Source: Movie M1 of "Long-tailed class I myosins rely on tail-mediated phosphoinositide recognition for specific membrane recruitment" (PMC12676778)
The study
Class I myosins are motors that bind both actin filaments and membrane phospholipids. The authors measure how the tails of Dictyostelium myosin-1B, -1C and -1D bind phosphoinositides, actin and microtubules, and film the myosins in living cells during endocytosis and mitosis.

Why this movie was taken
It is the untreated set (labelled Control) for macropinocytosis, the uptake of fluid into large vesicles; a companion movie uses a PI3-kinase inhibitor. Live Dictyostelium discoideum AX2 cells, starved beforehand, were filmed by confocal microscopy. Five panels, left to right, show different cells, each with one fluorescent marker in green: myosin-1C, myosin-1D (both YFP fusions), actin (probe not specified), CRAC-PH (reports PI(3,4)P2 and PI(3,4,5)P3) and TAPP2-PH (reports PI(3,4)P2). The clock (min:sec) runs from 00:00 to 00:29 over 60 frames, about 0.5 s apart. Scale bar 5 µm, drawn only in the last panel; whether all panels share this magnification is unsure.

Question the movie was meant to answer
Where is each marker in the cell during macropinocytosis, and how does its location change over time compared with the others?

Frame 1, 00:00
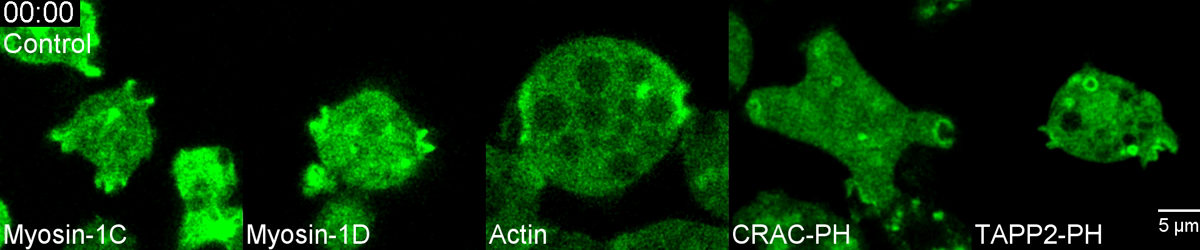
Dictyostelium feeds on fluid by macropinocytosis. A patch of plasma membrane rich in PIP3 forms, a ring of branched actin pushes up a cup around it, and the cup closes at its lip, or pinches off at its base, to release a vesicle (PMC7614961). In other work PIP3 sensors reach the new macropinosome first and PI(3,4)P2 sensors shortly after (PMC8980073). Class I myosins bridge actin and acidic phospholipids, so they could be placed by the lipid patch, by the actin, or by both. Since each marker is in a different cell, their order must be inferred by comparing stages of uptake, and CRAC-PH alone cannot tell PIP3 from PI(3,4)P2.

These cells are already active. Both myosins, over a substantial cytosolic pool, already line cups: myosin-1C marks a pair of projections flanking a hollow, and myosin-1D an outward-opening V on one side and a hook on the other. Myosin-1C also has an elongated internal patch of unknown identity. Actin is enriched in cortical patches at opposite sides of its cell, one with a shallow notch, while its large vacuoles lack a coat. CRAC-PH lines an open cup at the end of one arm, a small hook in another, and a ruffle below. TAPP2-PH marks ruffles, a surface claw, bright spots and a complete internal ring, probably a recent macropinosome, while larger dark vacuoles are bare, consistent with older compartments that have lost PI(3,4)P2.

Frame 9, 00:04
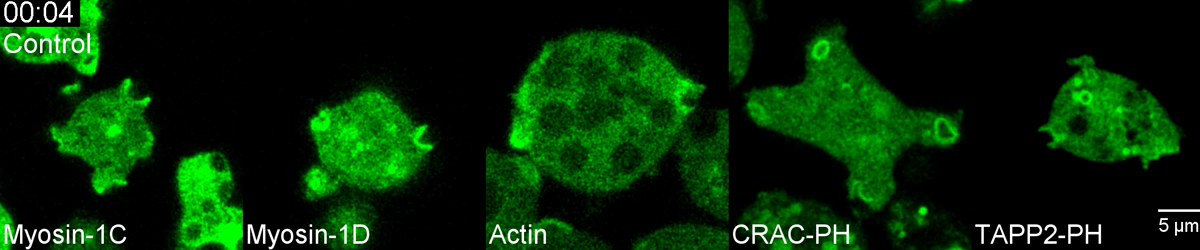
Cups form and apparently close within seconds, and the lipid seen by CRAC-PH (PIP3 or PI(3,4)P2) stays on their membrane as they do so. In the right arm of its cell the open cup becomes an unbroken ring by about 00:02 and remains one. A diffuse patch in the upper arm sharpens into a complete ring, although a cup cut crosswise would look the same, so sealing is not proven.

Actin is remodelled just as fast. Along one flank, a thin flap appears outside the cortical band and joins it at a bright base, as expected for a ruffle folding back; by 00:04 actin is massed at that base. On the opposite flank, the shallow notch deepens between two actin-rich lips, the start of a cup.

Myosin-1D keeps lining its open V, and its hook on the opposite side curls into a small ring by 00:04, so this myosin follows a cup through apparent closure. Myosin-1C stays on its paired lips, and a separate flap carrying it comes into view beyond another edge. Its internal patch shifts a micrometre or two and rounds up without being lost, so it is probably one structure rather than two. TAPP2-PH keeps its internal ring, which moves inward as a new flap emerges above it, consistent with PI(3,4)P2 persisting after internalisation.

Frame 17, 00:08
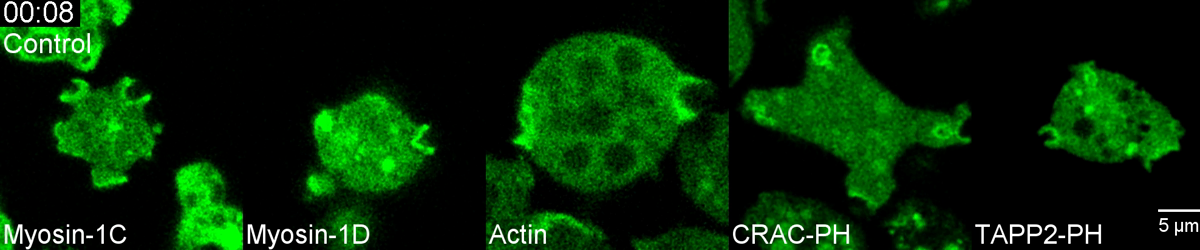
One site starts a new cup as soon as it has released a vesicle. In the right CRAC-PH arm the ring shrinks inward while a forked, CRAC-PH-bearing ruffle extends from its outer face, first joined to it in a Y, and opens as a second cup by 00:08. This fits closure at the cup base, in which the remaining lipid domain can make another macropinosome (PMC7614961). The upper ring is still complete at 00:08, a little farther in and with a short tail.

Actin builds a two-lipped cup from the earlier notch, bright at both lips and base, and spreads along the opposite flank, where the earlier mass has thinned.

Myosin-1C follows cup walls. Its first pair of lips curves farther round the hollow, and the outlying flap joins the cell at about 00:05 as the lip of a second cup. A small spot also appears just off another edge, probably a ruffle tip whose base lay outside the optical plane. Myosin-1D stays along its open V, which has not closed in 8 s, while its small ring on the opposite side fills into a solid patch.

TAPP2-PH's internal ring gives way to a spot, through lipid turnover or drift out of focus, while an elongated ring forms beneath the new flap and the surface claw deepens.

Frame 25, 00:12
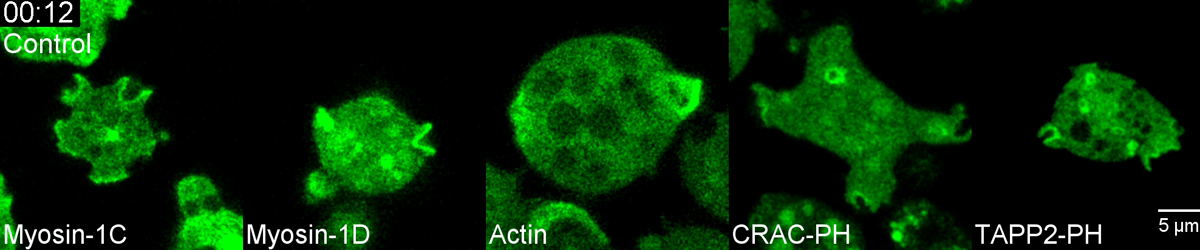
Actin now appears to close the cup it was building. From about 00:09 to 00:10 one lip lengthens and curls over the hollow, and by 00:12 it meets the other, making a nearly continuous actin-coated ring at the cell edge. This is as expected if polymerisation at the lip drives closure; an opening above or below the optical plane remains possible. Actin on the opposite flank thins, while the older vacuoles stay bare.

In the upper arm, the CRAC-PH ring moves a few micrometres inward, blurring around 00:10 and then sharpening again along the same path. This favours a sealed macropinosome still carrying its lipid, with the blur a matter of focus. The first vesicle in the right arm blurs in the same way, while the second cup there stays open. The lower ruffle curves into a new cup.

TAPP2-PH marks both the deepening surface claw and internal rings, the upper one now rounder. Myosin-1C's first cup still has an open mouth, while the lips of its second begin to spread apart; myosin-1D stays on its open V and on the solid patch opposite. Myosin-1C's central spot stays bright and drifts only about a micrometre, so it is a persistent structure; its identity is unclear.

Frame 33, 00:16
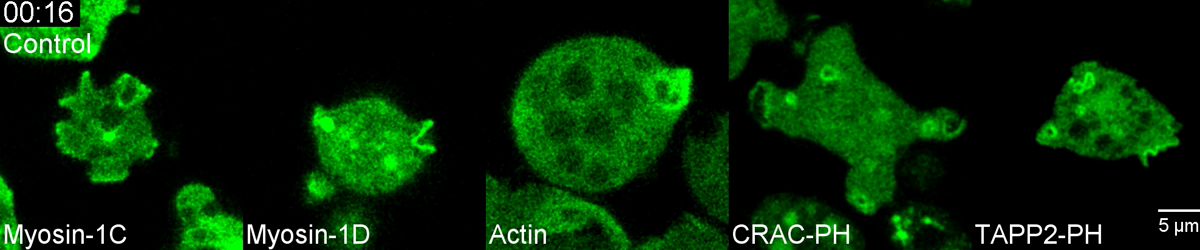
Several cups now narrow or appear to close, and myosin-1C follows one of them through this step. Its paired lips converge over about 4 s into an almost continuous ring around a hollow, so the myosin stays on walls and rim as the opening shrinks. Its second cup takes the other course: the lips splay apart until the hollow is only a notch, so closing is not inevitable, as known from failed cups elsewhere (PMC7614961). Myosin-1D's V does not narrow; its walls lengthen, so this cup is still growing.

After the lips meet, actin thickens on the outward side, while a thinner coat surrounds two small hollows on the cytoplasmic side. This probably reflects continued polymerisation where the rim came together, with the lumen pinched or folded.

CRAC-PH's lower ruffle rounds into a ring, the second right-arm cup narrows but keeps a mouth, and a broad cup with a thin outer wall opens on the left arm, behind which a compact internal spot brightens. The upper internal ring persists. TAPP2-PH's surface claw closes into a ring at about 00:14 to 00:15, so PI(3,4)P2 is already on the cup before apparent closure, not only on internalised vesicles. Above it, a small ring lies against the elongated one; their outlines stay distinct, so they look docked rather than fused.

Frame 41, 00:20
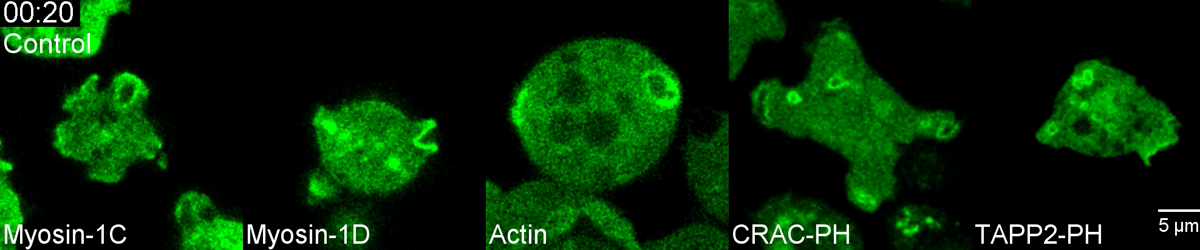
The actin cup is now drawn into the cell as a probable new macropinosome, and its coat is reorganised. The bulge beyond the cell outline flattens by about 00:18, its thick outer actin wedge thins, and the lumen opens into a rounder main hollow with a small side pocket. This suggests that the protruding rim is taken down once the lips have met, as actin turns over or contracts. The coat persists, heaviest on the plasma membrane side, so uncoating is incomplete. Actin meanwhile builds up again on the opposite flank, perhaps starting another cup.

Myosin-1C completes its outline: the weak outer stretch of its ring fills by about 00:19 while the hollow keeps much the same size, so the myosin does not leave promptly at apparent closure. Its second cup goes on flattening. Its central spot dims. Myosin-1D still lines an open, deepening V.

CRAC-PH's upper ring persists, so its lipid has stayed on this vesicle for over 10 s. The spot in the left arm resolves into a small, bright ring by about 00:18, probably a vesicle, behind the still open broad cup. The right cup narrows toward a slit and the lower ring flattens and dims. TAPP2-PH keeps its two touching upper rings, and the ring made from the claw shrinks but stays labelled.

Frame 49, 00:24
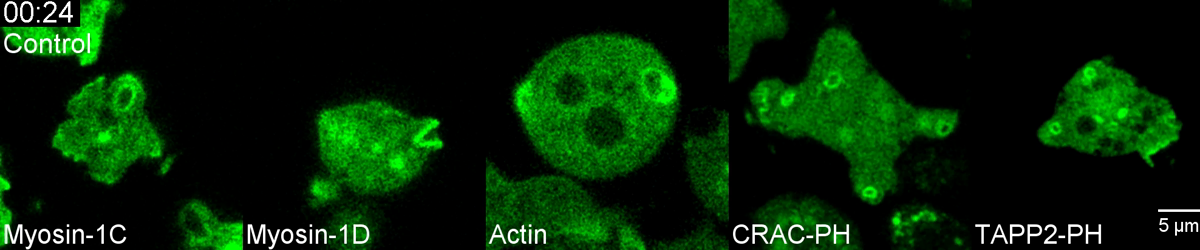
Cups that appear closed keep their markers for seconds, while older vacuoles may be fusing. In the actin cell, two adjacent, similar uncoated vacuoles give way around 00:21 to one about 1.3 times as wide, close to what pooling their volumes would give. This fits fusion, which in other work joins early macropinosomes to late ones (PMC8980073). However, the large one lies where one of the pair was, and the other fades over 2 to 3 s, so a focal shift could still mimic it. Actin surrounds the new vesicle, heaviest toward the plasma membrane, and condenses into a patch at the opposite pole.

Myosin-1C stays around its hollow, which narrows slightly, and its central spot is bright again by about 00:22 and still so at 00:24. Myosin-1D's V narrows as one lip extends, while its solid patch on the opposite side, having moved inward by more than a micrometre, fades at 00:23 to 00:24.

CRAC-PH's lower slit reopens as a clear ring and the right cup rounds into a small ring, so both probably close. The broad left cup instead narrows into a chain of small pockets, perhaps several vesicles at once. The upper ring blurs near 00:21 and recovers. TAPP2-PH's tip ring, formed earlier from the claw, remains sharp about 9 s after closure; only one of the two touching upper rings is left, by fusion or loss of focus.

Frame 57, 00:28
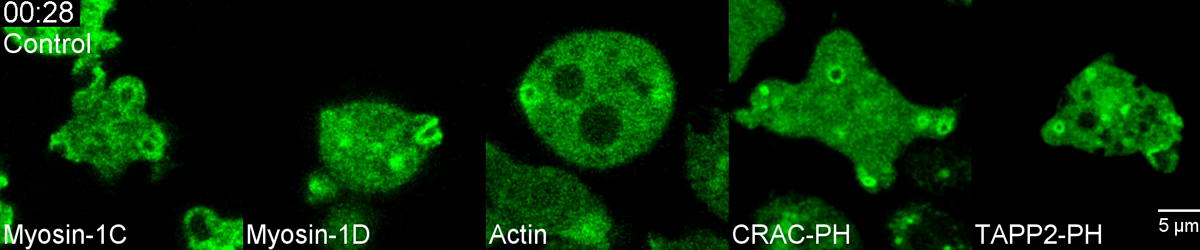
The new vesicle in the actin cell now parts from its actin, roughly 14 to 16 s after its lips met. From about 00:26 the cytoplasmic side of the coat fades first and the hollow shifts inward, leaving a wedge against the plasma membrane that thins within a further second to a faint patch. Either the coat disassembles unevenly, or the membrane peels off the actin scaffold, as light-sheet work describes at closure (PMC7616836). The hollow remains visible, so focus loss alone is unlikely. Bleaching is unlikely too, because actin at the opposite pole stays bright and its patch opens into a small ring, a new cup or vesicle.

Myosin-1D follows its cup as the lips converge from about 00:25 into a nearly closed loop, still labelled at 00:28. Myosin-1C blurs on its older ring while outlining a small hollow at another edge. Its central spot vanishes at about 00:25, too suddenly to separate dispersal from a change of focus.

CRAC-PH keeps its upper, lower and right rings, so its lipid can stay longer than this actin coat did, though in a different cell; the small left ring fades from view and the pockets beside it become bright spots. TAPP2-PH's upper ring weakens, its tip ring persists, and a labelled ruffle joins a dim flap to make a loop at the cell's edge.

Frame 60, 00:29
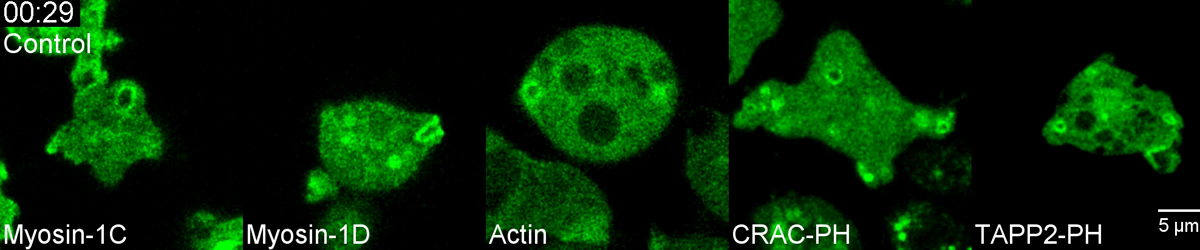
Myosin-1C remains on a probable new vesicle beside the upper projection, where a diffuse collar sharpens into a thin rim around an oval hollow. The hollow at the other edge vanishes within 0.5 s, as does a neighbouring cell's cup. This simultaneous loss, without sideways movement of the cell, suggests a focal shift, so losses of myosin-1C signal here are weak evidence for release.

Myosin-1D still lines both walls of its cup, now a narrow slot whose outer end is not convincingly sealed. Actin keeps its new small ring at one pole, while a patch persists at the old uptake site, so disassembly there is incomplete. CRAC-PH retains its upper ring, while its lower ring shrinks to a bright spot. TAPP2-PH keeps its ring near the tip and its surface loop.

Together, the cells suggest that both myosins occupy cup walls through narrowing and apparent closure, alongside actin and phosphoinositides. PI(3,4)P2, and PIP3 or PI(3,4)P2 as seen by CRAC-PH, can persist on probable internal vesicles, but separate cells cannot establish the exact order of loss.

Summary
Macropinocytosis couples a phosphoinositide-rich membrane patch to actin that raises and closes a cup; class I myosins can link the two. These cells fed continuously for 29 s. Actin built a two-lipped cup by 00:08; its lips met around 00:12, the protruding bulge flattened by about 00:18, and the coat largely thinned between 00:26 and 00:28, leaving a patch. Actin meanwhile formed a small ring at the opposite pole. Myosin-1C lined open lips from the start, a nearly closed ring at 00:16 and a complete one by 00:19, still there at 00:29; a second myosin-1C cup splayed open and flattened without closing. Myosin-1D lined one cup throughout, which deepened and then narrowed to a slot without proven closure, while another curled into a ring by 00:04, became a solid patch and faded by 00:24. A CRAC-PH ring formed in one arm by 00:04, moved inward by 00:12 and lasted to 00:29; in another arm a cup closed by about 00:02 and a second opened from the same place. TAPP2-PH marked a surface claw that closed into a ring at about 00:14 to 00:15 and stayed near that tip. Older, larger vacuoles lacked visible coats.

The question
The movie answers this partly. Location is clear: all five markers are enriched on ruffles and cups, with both myosins along the cup walls as well as at the tips (00:08, 00:16). Actin is heaviest at the lips and, after apparent closure, on the plasma membrane side (00:16, 00:24). CRAC-PH and TAPP2-PH mark both surface cups and probable vesicles; CRAC-PH binds both PIP3 and PI(3,4)P2, so it does not show which of them persists. Timing is weaker. Myosin-1C remains around a hollow for roughly 10 to 13 s after apparent closure, to the end of the movie, while the actin coat is shed after about 14 to 16 s. TAPP2-PH stays on its tip ring for about 14 s and CRAC-PH on its upper ring for about 25 s, both still present at the end. Separate cells, a single optical plane and focal shifts prevent a firm order of recruitment or loss.

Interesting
First, actin leaves the new vesicle unevenly, from the cytoplasmic side first, as the hollow moves inward (00:26 to 00:28). Actin toward the plasma membrane might push the vesicle, or be a scaffold from which the membrane has peeled, as described at cup closure in other work (PMC7616836). I am moderately confident of the asymmetry but not of its cause. Fast volumetric imaging of actin with a membrane marker and a fluid dye would test this.

Second, two uncoated vacuoles give way to one about 1.3 times as wide around 00:21, the size expected from pooling two equal volumes. Fusion is plausible, but the large vacuole sits where one of the pair was and the other fades gradually, so a focal change remains possible and confidence is low to moderate. Vacuoles loaded with two dyes and followed in three dimensions should mix contents if they fuse.

Third, myosin-1C has a central spot that lasts from about 00:04 to 00:24, dimming briefly near 00:20 before it vanishes, and myosin-1D has internal spots for most of the movie. They could be endosomes, deep folds, a microtubule-organising centre or fusion-protein aggregates. I am fairly sure they exist but not what they are. Endosomal and centrosomal markers, microtubule depolymerisation and tail mutants could separate these possibilities.

